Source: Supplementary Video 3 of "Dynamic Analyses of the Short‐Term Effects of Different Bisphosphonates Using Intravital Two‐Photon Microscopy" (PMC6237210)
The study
The authors use intravital two-photon microscopy in living, anaesthetised mice to examine how three bisphosphonate drugs (risedronate, alendronate, minodronate) act on mature osteoclasts, the cells that resorb bone, within a day of a single injection.

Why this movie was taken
It is the risedronate case in a set that also has an untreated control and the two other drugs. The mouse is an a3-GFP knock-in (8-week-old female) given daily RANKL injections to create osteoporotic conditions, then imaged at the inner surface of the skull bone 12 h after intravenous risedronate (50 µg/kg). Green is GFP fused to the a3 subunit of the V-type proton pump, abundant in mature osteoclasts, so it shows both the cells' outlines and where the pump lies within them. Single panel; bone is not shown in a separate colour. Scale bar 50 µm; the printed clock runs from 0:00:00 to 0:20:00 (20 min); playback 300×.

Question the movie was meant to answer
What do the shapes of mature osteoclasts and the distribution of their proton pumps do over time, 12 h after risedronate?

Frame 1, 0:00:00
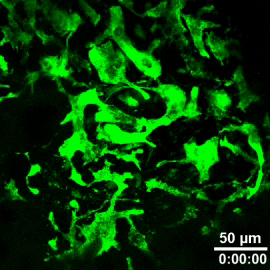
The cells here are mature osteoclasts on the inner surface of a living mouse's skull, large multinucleated cells made by fusion of monocyte-lineage precursors and boosted in this animal by daily RANKL. To resorb bone, an osteoclast seals itself to the mineral with an actin ring and delivers a3-containing V-ATPase from lysosome-related vesicles to a ruffled border, where the pump acidifies the bone beneath. Risedronate binds mineral and enters the cell as it resorbs. There it inhibits farnesyl pyrophosphate synthase, starving Rho, Rac and Rab GTPases of the lipid anchors they need for cytoskeletal control and vesicle traffic. The movie therefore asks whether, 12 h after the drug, cell shape and pump placement still change.

At this moment the osteoclasts are abundant and still strongly a3-GFP positive, with no widespread fragmentation into apoptotic bodies. Many are elongated or branched, sending thin, often blunt-tipped arms tens of micrometres long and curving around unlabelled spaces, probably vessels or marrow. Rounded dim areas within some cell bodies are probably nuclei or large vacuoles that exclude the pump. The pump fills much of the cytoplasm in several cells and is patchier in others, though saturated signal hides finer gradients. Whether these arms are moving or stalled, one frame cannot say.

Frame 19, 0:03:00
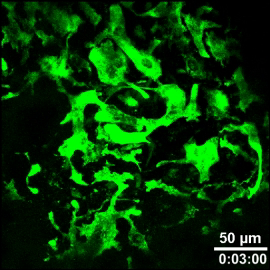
Twelve hours after risedronate, these osteoclasts can still remodel their edges, but over these three minutes they do so locally and stay in place. The crescent-shaped cell below the central cavity draws in its thin, pointed tail by about 6 µm. The large branched cell shortens its side arm slightly, and the tip becomes thicker and blunter, as if cytoplasm gathers there as the arm withdraws. The slender upright process beside the cavity instead lengthens by about 3 µm, so the cells are not simply shrinking.

Such retraction probably reflects actomyosin contraction and loss of adhesion at the tip, which would mean Rho-family control is not wholly lost. A fine thread between a small, strongly labelled body and the branched cell's upper end also loses its signal over a gap of 2-3 µm, either breaking or thinning below detection. Movement alone cannot show how far the drug has blocked prenylation.

Most bright bodies stay bright and patchy regions stay patchy. The exception is the lower lobe of the branched cell, whose a3 signal fades by about a fifth while its upper body loses little. Pump-bearing vesicles may be leaving the lobe, or the lobe may be lifting out of the optical section.

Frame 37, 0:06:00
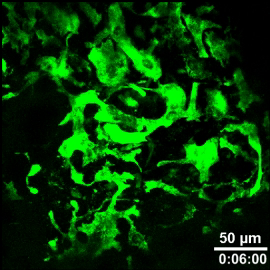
The osteoclasts continue to adjust their edges by a few micrometres without leaving their places. The crescent-shaped cell loses the last of its pointed tail, the blunt arm reaching into the central cavity withdraws slightly, and the upright process extends a little further. Protrusion and retraction also share single arms: the branched cell's side arm pulls in its lateral tip while raising a small spur from its upper edge. Because neighbouring edges move in opposite directions, tissue drift is a poor explanation; each cell is probably balancing actin-driven protrusion against contraction and adhesion.

The thread between the small body and the branched cell's upper end, interrupted at 0:03, becomes continuous again by 0:05 and thickens by 0:06. The partners may have touched again through a new protrusion, or cytoplasm may have refilled a strand that had thinned below detection. The earlier gap therefore did not amount to a lasting separation.

Inside the cells, the pump-poor patches already present at the base of the cavity-bordering cell and in its neighbour persist with little change, as nuclei or large vacuoles would. The branched cell's lower lobe fades further, to about two-thirds of its starting signal, while the crescent-shaped cell keeps its brightness. Local loss of pump and movement out of focus both remain possible, and no build-up along one edge is visible.

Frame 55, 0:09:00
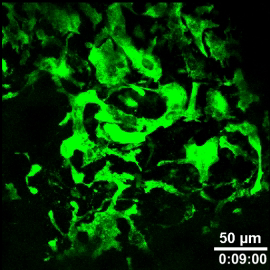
The osteoclasts keep remodelling slowly while staying anchored, and the clearest change is now in the thin cytoplasmic bridge. The strand joining the small, strongly labelled body to the upper end of the branched cell begins as a smooth, slack curve, then thins on the small body's side and draws into a sharper bend, still unbroken. Cytoplasm is probably draining from it while actomyosin tension tightens it against a remaining attachment. Whether it links two cells or two lobes of one cannot be told here.

The branched cell's side arm is changing direction as well as length: its lateral tip withdraws by about 2 µm while its upper spur climbs toward the beaded end of a thin strand, without yet reaching it. The rounded cell body bordering the large dark space pulls in its outer edge by about 2 µm in a single minute. In the upper part of the field, an elongated cell loses the broad foot at the end of its arm, which tapers to a slim tip, probably as adhesion there is released.

The a3 pump still shows no sustained move toward one edge, so these shape changes proceed without obvious pump accumulation there.

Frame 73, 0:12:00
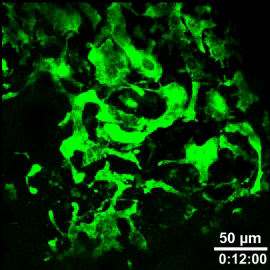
The osteoclasts are now losing or thinning some of their finest connections while their bodies stay anchored. The taut bridge between the small body and the branched cell's upper end fades at its thinnest point to about two-fifths of its 0:09 signal. The branched cell keeps a hanging prong, while the small body rounds up. Only a faint trace spans the gap, so the bridge is close to parting, probably as contraction draws cytoplasm to either side, but complete rupture is not shown. In culture, thin bridges between osteoclast compartments often break when stretched, and separated bodies can fuse again (PMC3349023).

Below the crescent-shaped cell, a pronged arm slims to a taper, and its side prong narrows at the neck to leave a small, a3-positive bulb. Signal persists in the neck at the limit of resolution, so the prong looks constricted rather than shed, and it is not evidence of apoptosis.

The branched cell's side arm, which had been turning upward as its lateral tip withdrew, now meets the beaded end of the thin strand above it, so protrusion still works there. Contact cannot be told from fusion.

The pump-poor oval at the base of the cavity-bordering cell continues to fill in. A nucleus or vacuole has probably left the optical section; the pump still shows no sustained polarisation.

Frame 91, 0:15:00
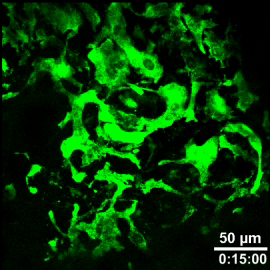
The osteoclasts keep reshaping individual margins while their main bodies stay put. The clearest change borders the narrow, unlabelled space beside the central cavity. There a blunt lobe that bulged into the space flattens over the first minute or two, leaving a smoother, straighter wall that then holds. Local actomyosin contraction probably draws this lobe back, though cytoplasm flowing along the cell could also smooth it. Lower down, the hooked tip of a slender process straightens, suggesting that thin arms still change tension or attachment.

The gap left by the thinned bridge stays open, and its faint trace weakens further. The small bulb below the crescent-shaped cell keeps its brightness and remains attached to the tapered arm by a weak neck, so the constriction neither completes nor reverses.

A small ring around a pump-poor centre appears in the cavity-bordering cell, possibly a vacuole with a3 on its membrane, but it could simply have entered the optical section. Most strongly labelled bodies keep their pump pattern, so edge remodelling still proceeds without resolvable large-scale polarisation.

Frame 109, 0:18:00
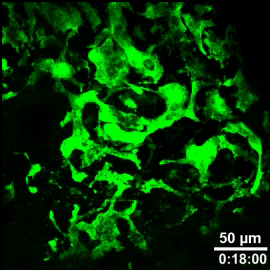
The osteoclasts are still adjusting arms and contacts while their bodies stay anchored. The small a3-positive bulb beside the tapered arm below the crescent-shaped cell swings upright, and over the first two minutes its weak neck strengthens, restoring a forked tip that then persists. Cytoplasm has probably flowed back into a link that was constricted but never cut, so thinning of an osteoclast arm can be reversible.

Beside the cavity, the foot of the upright process changes from two prongs to a single point extended outward by a few micrometres, while its other side blends into the base of the cavity-bordering cell. Protrusion and retraction probably operate together here, but overlap cannot be told from fusion. A similar approach is under way between the broad, star-shaped cell and the short arm of its neighbour: the upper part of the cleft between them is filling with a3-positive cytoplasm while its lower part stays dark.

The gap left by the thinned bridge remains open. The compact cell above the large dark space, which had been spiky, draws its outline into a rounder shape without gaining total a3 signal. That looks like rounding rather than recruitment of more pump. No sustained accumulation at any edge is seen elsewhere.

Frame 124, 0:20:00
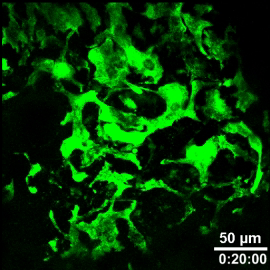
The osteoclasts end the recording still making small, independent edge adjustments while their bodies stay anchored. The broad, star-shaped cell blunts the hooked end of its thin arm and draws it back by about 2 µm, and at its other side it now appears joined to its neighbour's arm across the upper part of the cleft. A neighbouring elongated cell smooths its ragged end, and the branched cell's side arm stays in contact with the thin strand above. Shifting actomyosin tension, local detachment and new contacts probably drive these changes. The bulb on the tapered arm remains attached and evenly a3-positive.

Over 20 minutes, then, margins and thin links remodel without sustained pump build-up at an edge or widespread fragmentation. In earlier intravital work, resorbing osteoclasts adhered firmly, whereas non-resorbing ones were loosely attached and moved laterally (PMC6443987). These bodies do not travel, and their edge movement is not distinctive: in the untreated companion movie the labelled outlines change about as fast, by roughly 6-10% of their area per minute in both. The RANKL given to this mouse is another possible cause, since soluble RANKL made osteoclasts highly dynamic in vivo within 20 minutes (PMC7938889). This movie alone therefore cannot attribute the restlessness to risedronate.

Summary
Mature osteoclasts resorb bone by sealing onto mineral and concentrating a3-containing V-ATPase at a ruffled border. Risedronate would be expected to disturb this by depriving Rho, Rac and Rab GTPases of lipid anchors. In this movie the a3-GFP-positive osteoclasts stay anchored for 20 minutes while reshaping their margins and thin arms.

From 0:00 to 0:06 the crescent-shaped cell withdraws its tail by about 9 µm, the upright process beside the cavity lengthens, and the branched cell's side arm shortens while raising an upward spur, which meets a thin strand by 0:12. A cytoplasmic bridge is interrupted at 0:02-0:04, continuous again by 0:06, tightened by 0:09 and reduced to a faint trace by 0:12. A lobe flattens before 0:15. A constricted side prong keeps a weak neck, which strengthens again by 0:17. Edge changes continue to 0:20.

Such opposed local movements probably reflect actin protrusion, actomyosin contraction and changing adhesion in individual arms. Widespread apoptotic fragmentation is not seen. The pump stays broadly distributed in most bodies, but the branched cell's lower lobe loses about half its signal by 0:14 and partly regains it, perhaps through a change in focal depth.

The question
The movie answers partly. It shows shape clearly: mature osteoclasts remain in place but remodel their edges, as comparison of 0:00, 0:06, 0:12 and 0:20 shows for the crescent's tail, the branched cell's arm and the bridge. The rate is not distinctive: in the untreated companion movie the labelled outlines change about as fast, although that is one field in each condition.

It answers pump distribution less well. Most bodies keep broad or patchy a3 signal from 0:00 to 0:20, without sustained accumulation at one edge, but saturation hides gradients and the imaged plane may miss a bone-facing border. Small pump-poor areas come and go, perhaps with focus.

The movie cannot attribute the movement to risedronate; the daily RANKL is another possible cause. Nor can it show whether the pumps acidify bone. The study's companion pH-probe movie does bear on that: acid signal overlaps about 13% of the osteoclast area in the control panel and almost none in the risedronate panel. A cell can evidently stay mobile and rich in pump protein in a condition where acid release is scarcely detected, though those are different mice.

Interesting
First, the broad, star-shaped cell and its neighbour's short arm are separated by a cleft whose upper part fills with a3-positive cytoplasm, mainly from 0:16 to 0:20, while the lower part stays dark. This could be contact, overlap or early fusion; I am confident of the apposition, not of fusion. Two-colour mosaic labelling with z-stacks, or photobleaching one partner, would test for cytoplasmic or membrane exchange.

Second, the cell at the upper margin of the large dark space changes from spiky to compact and round between about 0:10 and 0:20. Its total a3 signal and saturated area hardly change, which favours rounding, perhaps with vertical movement, over pump gathering; confidence is moderate because saturation limits the measurement. Unsaturated z-stacks with a membrane marker and pH probe would help.

Third, thin links can be reversible: the bridge closes a gap before thinning again, and the prong's neck weakens and recovers. In culture, osteoclast compartments joined by thin bridges can separate and fuse again (PMC3349023), but no cell division is shown here. Confidence in the visible changes is high, in true rupture low. Faster volumetric imaging with a membrane dye and myosin inhibition would test tension-driven rupture.

